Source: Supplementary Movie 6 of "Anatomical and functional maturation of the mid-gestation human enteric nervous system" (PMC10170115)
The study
The authors examine donated second-trimester human fetal intestine, describing the anatomy of its enteric nervous system and filming the movements of intact pieces of gut kept alive in an organ bath at several gestational ages.

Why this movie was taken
It is the drug-treated half of a pair; Movie 5 shows 14-week duodenum at baseline. A 25 mm segment of duodenum at 14 postconceptional weeks is filmed after adding tetrodotoxin, a sodium channel blocker used to inhibit neuronal activity (1 µM in the paper; the movie legend says 100 mM, so the dose is inconsistent). The tissue is pinned at the mesenteric border in circulating oxygenated Krebs solution at 37 °C. Single greyscale camera view from above, with no fluorescent marker; the pale horizontal tube is the duodenum, proximal left, distal right. The movie covers 10 min, recorded at 3.75 frames/s and played at 20x speed. No clock or scale bar is visible in the frames supplied.

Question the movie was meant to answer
With neuronal activity blocked, does the gut wall move at this age, and if so, where, in which direction and how often?

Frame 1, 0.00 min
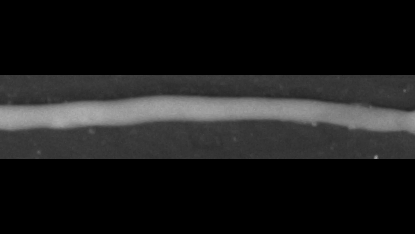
This fetal duodenum is a muscular tube around an epithelial lining, its wall containing circular muscle, an outer longitudinal layer that is still maturing at about this age, and between them the myenteric plexus of enteric neurons and glia. In mature gut, interstitial cells of Cajal generate slow waves that spread through electrically coupled muscle. Where depolarisation opens enough calcium channels, muscle shortens: circular muscle narrows the lumen, longitudinal muscle shortens the tube. Enteric neurons shape this rhythm, classically by exciting muscle on the oral side of a stimulus and relaxing it on the anal side.

Tetrodotoxin blocks the sodium channels that carry most neuronal action potentials, while largely sparing calcium-driven muscle contraction. Movement that persists would therefore probably be myogenic, paced by muscle or interstitial cells; stillness would suggest either that neurons are required or that the muscle is quiescent.

At the start, the wall shows no deep ring of contraction: the segment keeps a nearly even calibre, with only gentle bends and a slight indentation near the distal end. That indentation could be a shallow contraction or simply fixed shape or pinning. One frame cannot separate resting muscle from a pause between contractions, nor reveal direction or frequency.

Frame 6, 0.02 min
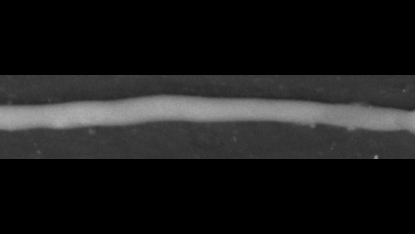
The duodenal wall is already being displaced with the drug present. Over about a second, small tissue tags on the distal half shift slightly toward the proximal end while particles on the bath floor stay put, so the tissue itself has moved. The tube keeps its calibre there, and the gentle mid-segment bend looks slightly sharper.

Axial movement without narrowing would fit muscle shortening lengthwise somewhere proximal and pulling the neighbouring wall with it. If so, the drive is probably myogenic, since tetrodotoxin should silence most neuronal spikes. The longitudinal layer is still immature at this age, however, and a weak circular contraction elsewhere, or a nudge from the circulating Krebs solution, could also drag the tube. One small step does not show a propagating wave. The distal indentation, where the wall is about a sixth narrower than on either side, barely shifts in this second. That does not distinguish a fixed shape from a contraction, because a muscle ring in gut of this kind can last several seconds.

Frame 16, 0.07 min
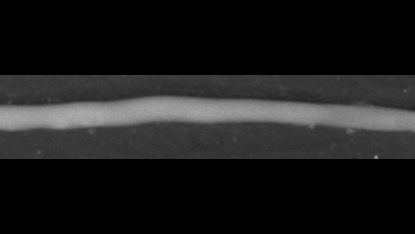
The duodenum is still moving in tetrodotoxin, and the clearest change is now at its distal end. A shallow ring of narrowing there is moving distally: over about four seconds it advances by roughly a quarter of a tube width, and the wider wall just beyond it is lost from view, leaving a smoothly tapering outline. A fixed shape or pin should not do this. The tissue tags upstream first move the opposite way, slightly farther proximally, and then begin to return, so sliding of the whole tube does not explain the shift.

Circular muscle contracting in sequence along the wall is the best reading, though twisting of the distal end at the edge of view could contribute. Upstream, the wall sways sideways without clear narrowing, probably passive tugging by muscle elsewhere, although bath flow remains possible.

The drive is probably myogenic. One ring leaving the view gives a local direction but no rhythm, and it says nothing about the rest of the segment.

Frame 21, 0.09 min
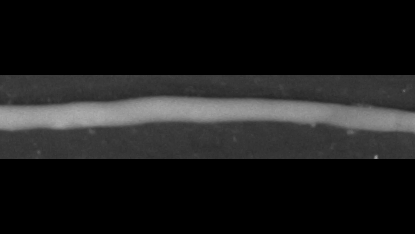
The distal half of the duodenum is bending again in tetrodotoxin rather than clearly constricting. Over about a second the wall beside the first distal tissue tag shifts sideways and its lower margin draws in just beyond the tag, while that tag moves distally, reversing its earlier proximal drift, and the second tag moves less. The calibre between the tags falls by only about 2%, no more than it fluctuates during the sway, so a local circular contraction there is not established.

The proximal half and the bath-floor particles hardly move, which makes drift of the whole preparation less likely and favours a force generated within the wall. Muscle shortening at a distance, probably myogenic, could push and pull this part passively. The tags going back and forth within a few seconds would fit a rhythmic pull, though one swing cannot set a rate and bath flow is not excluded. The distal ring that left the view has not been replaced, and no narrowing travels here.

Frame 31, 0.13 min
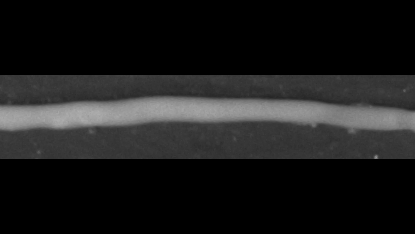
The duodenum keeps flexing in tetrodotoxin, and a new shallow ring has appeared near its distal end, with wider wall visible beyond it. It begins where the first ring was seen, about six to seven seconds later, and starts moving distally just as the first did, while the tissue tags are slipping the other way. This is therefore probably a second contraction passing along the same stretch of wall, rather than the return of one fixed notch. Repeated rings at this interval would fit myogenic pacing at roughly 8–10 per minute, but one interval is a rough guide. Twisting of the end could still contribute.

The wall beside the first tag sways sideways and mostly returns within about two seconds while its calibre barely changes, so this part is better read as bending or passive tugging. Between the tags the wall does not tighten clearly. The proximal half stays nearly still, so the travelling contraction is confined to the distal end.

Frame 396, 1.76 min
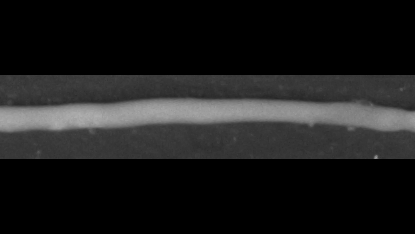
The duodenum has kept sending shallow rings of circular contraction along its distal end during the past minute and a half in tetrodotoxin. At first they recur about every seven to eight seconds, each narrowing the wall by roughly 15% and moving distally out of view; later ones start farther upstream and come less regularly. In the last ten seconds the direction reverses: a bulge appears at the distal end and moves proximally by about one tube width, with a narrowing following it, while the tissue tags hardly shift.

The bend beyond the tags eases into a nearly straight taper, sharpens again and partly softens as this wave passes, so it is probably shaped by the contraction rather than by bath flow; bath-floor particles hold still. Reversal suggests that no fixed polarity guides these waves, as expected if the leading myogenic pacemaker site shifts.

The wall between the tags is slightly fuller than before. The proximal wall lies a little to one side at almost unchanged calibre, which fits passive displacement. With rings confined to the distal end, the segment shows no coordinated propulsion.

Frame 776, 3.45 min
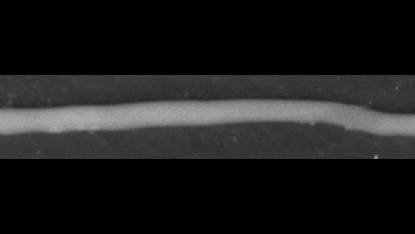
The distal end of the duodenum has become quieter in tetrodotoxin: after about two minutes its travelling rings lapse and the notch disappears, leaving a nearly even tube, while the whole wall goes on swaying. Muscle that contracts in bursts, with pauses between, would explain this better than a permanent constriction.

The sway is rhythmic and strongest from the middle to the distal end. Around the two tissue tags the wall flexes into a sharper S-shaped bend, relaxes to a gentle slope and sharpens again about seven seconds later, close to the 8 per minute of the sway over this interval. Muscle paced by slow waves is the likeliest driver with neuronal spikes presumably blocked; the mature human duodenum cycles at roughly 11–12 per minute. Rhythmic bath flow could also sway the tube.

The wall between the tags keeps the calibre it had at 1.76 min, so there is no local circular tone to report there. The crest of the broader bend now lies farther distally, while the proximal wall is slightly displaced at similar calibre: a change of posture, with no narrowing travelling in either direction at this moment.

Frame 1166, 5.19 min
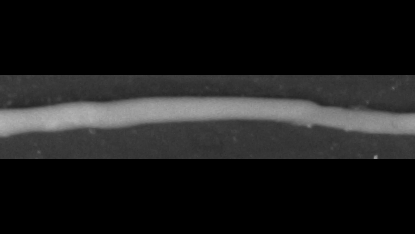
The duodenum's distal muscle is again sending waves along the wall after more than five minutes in tetrodotoxin, and their direction has reversed. From about 3.5 to 4.7 min shallow narrowings near the distal end moved distally out of view; from about 4.85 min they travel proximally instead. Each dent can be followed from beyond the second tissue tag almost to the first, about two tube widths in roughly 15–20 seconds, with the next following before it fades. They stop near the first tag, leaving a sharp shoulder there and a slightly slimmer segment beyond. The tags move much less than this, so the wave is a contraction passing through the wall and not sliding.

Movement is no longer mainly distal. The sideways sway of the proximal third has grown since about 3.7 min, its wall swinging away from a small spot that stays in place and partly returning over about four seconds at nearly constant calibre, so this is bending. The proximal end has also begun to bulge.

With neuronal spikes presumably blocked, reversible waves fit myogenic pacing from a shifting site. No deep ring forms.

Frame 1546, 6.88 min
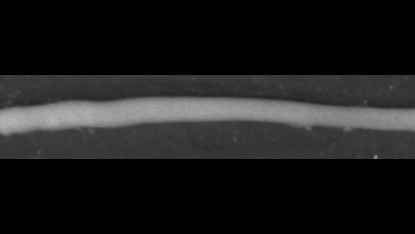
The duodenum stays active almost seven minutes into tetrodotoxin, and a new train of rings has started at its proximal end. Since about 5.5 min shallow narrowings have entered there one after another, each pushing a bulge ahead of it. In the present cycles a notch appears at the cut-off end, moves distally by about half a tube width in roughly six seconds and fades, and the next appears about eight seconds after the last, near 7 per minute. Circular muscle contracting in sequence explains this better than rotation or sliding, since each new notch starts again at the end. The rings die out within about one tube width, so the middle stays smooth.

At the distal end, a sharp shoulder beside the first tissue tag re-formed several times (about 5.8 to 6.3 min) and has now relaxed into a straighter taper, but the wall between the tags remains slim, suggesting tone that outlasts the individual contractions.

The nearby proximal wall still swings sideways with little calibre change, and the tags slip proximally and return by about a fifth of a tube width, probably from bending or slight lengthwise shortening. The drive is probably myogenic. The proximal and distal events remain separate, with nothing passing between them.

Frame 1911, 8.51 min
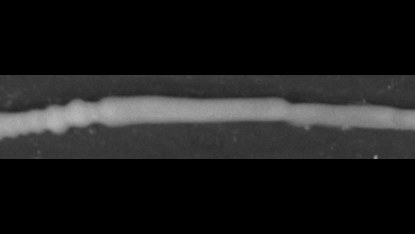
The duodenal circular muscle now contracts in deeper, distinct rings that travel, still in tetrodotoxin. The proximal quarter, almost smooth at 6.88 min, has become beaded. The train from the proximal end has spread distally, and since about 7.9 min a second site, roughly three tube widths from that end, produces its own deep notch. Over about eight seconds the leading notch there advances distally past the fixed spot by about one tube width, and a new one forms behind it, giving roughly 7 per minute. On the other side of this site a bulge moves proximally, toward the rings coming from the end. The site therefore probably initiates waves in both directions.

Another train has just begun distally, at the shoulder just proximal to the first tissue tag: its narrowing moves proximally while the tag barely shifts. The middle stays wide and even.

Tube rotation or bath flow would not explain rings leaving one place in opposite directions. Several pacemaker sites within coupled muscle would, and embryonic chick gut likewise starts oppositely directed waves at nucleation sites, insensitive to tetrodotoxin (PMC5319669). This would mix rather than propel. Neuronal block itself is not verified here.

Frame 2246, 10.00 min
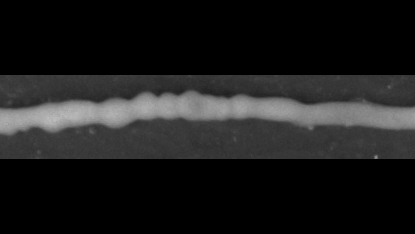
The duodenal circular muscle now rings most of the segment, still in tetrodotoxin: the middle, smooth at 8.51 min, has become beaded, with rings narrowing the wall by up to about 30%. Two wave trains have grown toward each other. One starts at the proximal site and moves distally at about one tube width in six seconds; the other keeps starting just proximal to the first tissue tag and moves proximally, at about one width in five seconds at first and more slowly near the meeting point. Both repeat about 7.5 times per minute. The tissue tags shift much less, so passive sway is not the main cause. Beyond the tags the wall shows only shallow ripples.

Where the trains meet, the wall forms a darker bulge, about a fifth wider than the earlier tube, probably lumen fluid trapped between opposing waves. Opposing waves in embryonic chick gut annihilate where they meet (PMC5319669); here the muscle beyond is probably refractory, though its electrical activity is unseen.

This strengthens the case for myogenic pacing from separate sites, producing movement in both directions rather than net propulsion. Without a check on neuronal block, a residual neural contribution cannot be excluded.

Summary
This fetal duodenum moves by shortening its circular muscle, which narrows the tube, while the wall also sways sideways. Tetrodotoxin should silence most neuronal spikes but spare calcium-driven contraction, so the drive is probably myogenic, paced by slow waves in muscle or interstitial cells of Cajal.

From the start, shallow rings narrow the distal end by about 15% and move distally out of view; near 1.7 min one travels proximally. They lapse from about 2.1 to 3.4 min, return moving distally, and from about 4.85 min run proximally to the first tissue tag. Sideways sway runs throughout and strengthens proximally after about 3.7 min. Rings enter from the proximal end from about 5.5 min, a second proximal site becomes active near 7.9 min, and a train begins just proximal to the first tag near 8.45 min. By 10.00 min rings of up to 30% bead most of the segment, and two trains meet in the middle.

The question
Yes, the wall moves with tetrodotoxin present. Contraction is distal at first, then appears separately at the proximal end, and finally spreads into the middle from sites inside the segment. Travel is in both directions, can reverse at one place, and shows no clear net propulsion. The late rings recur at about 7.5 per minute, and the earlier sway at about 7–9.

In the baseline Movie 5 the same segment begins with rings, is nearly smooth from about 1.5 to 4.2 min, then forms trains that also travel both ways, at about 8–8.5 per minute. One starts close to the same place, just proximal to the first tag. Ring contractions and their two-way travel therefore did not need the drug and were not abolished by it. Rings occupied more of the recording at baseline, but one segment cannot separate a drug effect from natural waxing and waning. Neuronal block is not verified, and the stated doses conflict.

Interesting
The late trains start inside the segment and persist there, in one case near the same place before and after the drug. Local pacemaker sites in coupled muscle would explain this. Embryonic chick gut shows the same behaviour, with tetrodotoxin-insensitive waves that arise at nucleation sites and annihilate on meeting (PMC5319669). Calcium imaging, multielectrode recording and KIT staining at the site would test it; cutting the segment should leave each part rhythmic.

Activity fades and returns in both recordings, so release from tonic neural inhibition need not explain its late growth here. In mouse intestine tetrodotoxin abolishes clustering of contractions while leaving the myogenic rhythm (PMC7817771); the fetal pauses may have another origin, such as stretch, warming or recovery from handling. Longer recordings, vehicle controls and nitric oxide synthase inhibition would help.

Between about 5 and 6 min, larger proximal swings recur roughly every 0.35 min among smaller ones. Two slightly different pacemaker rates could beat together, but this is sway at nearly constant calibre, so confidence is low. Spectral analysis with slow-wave recording would discriminate.

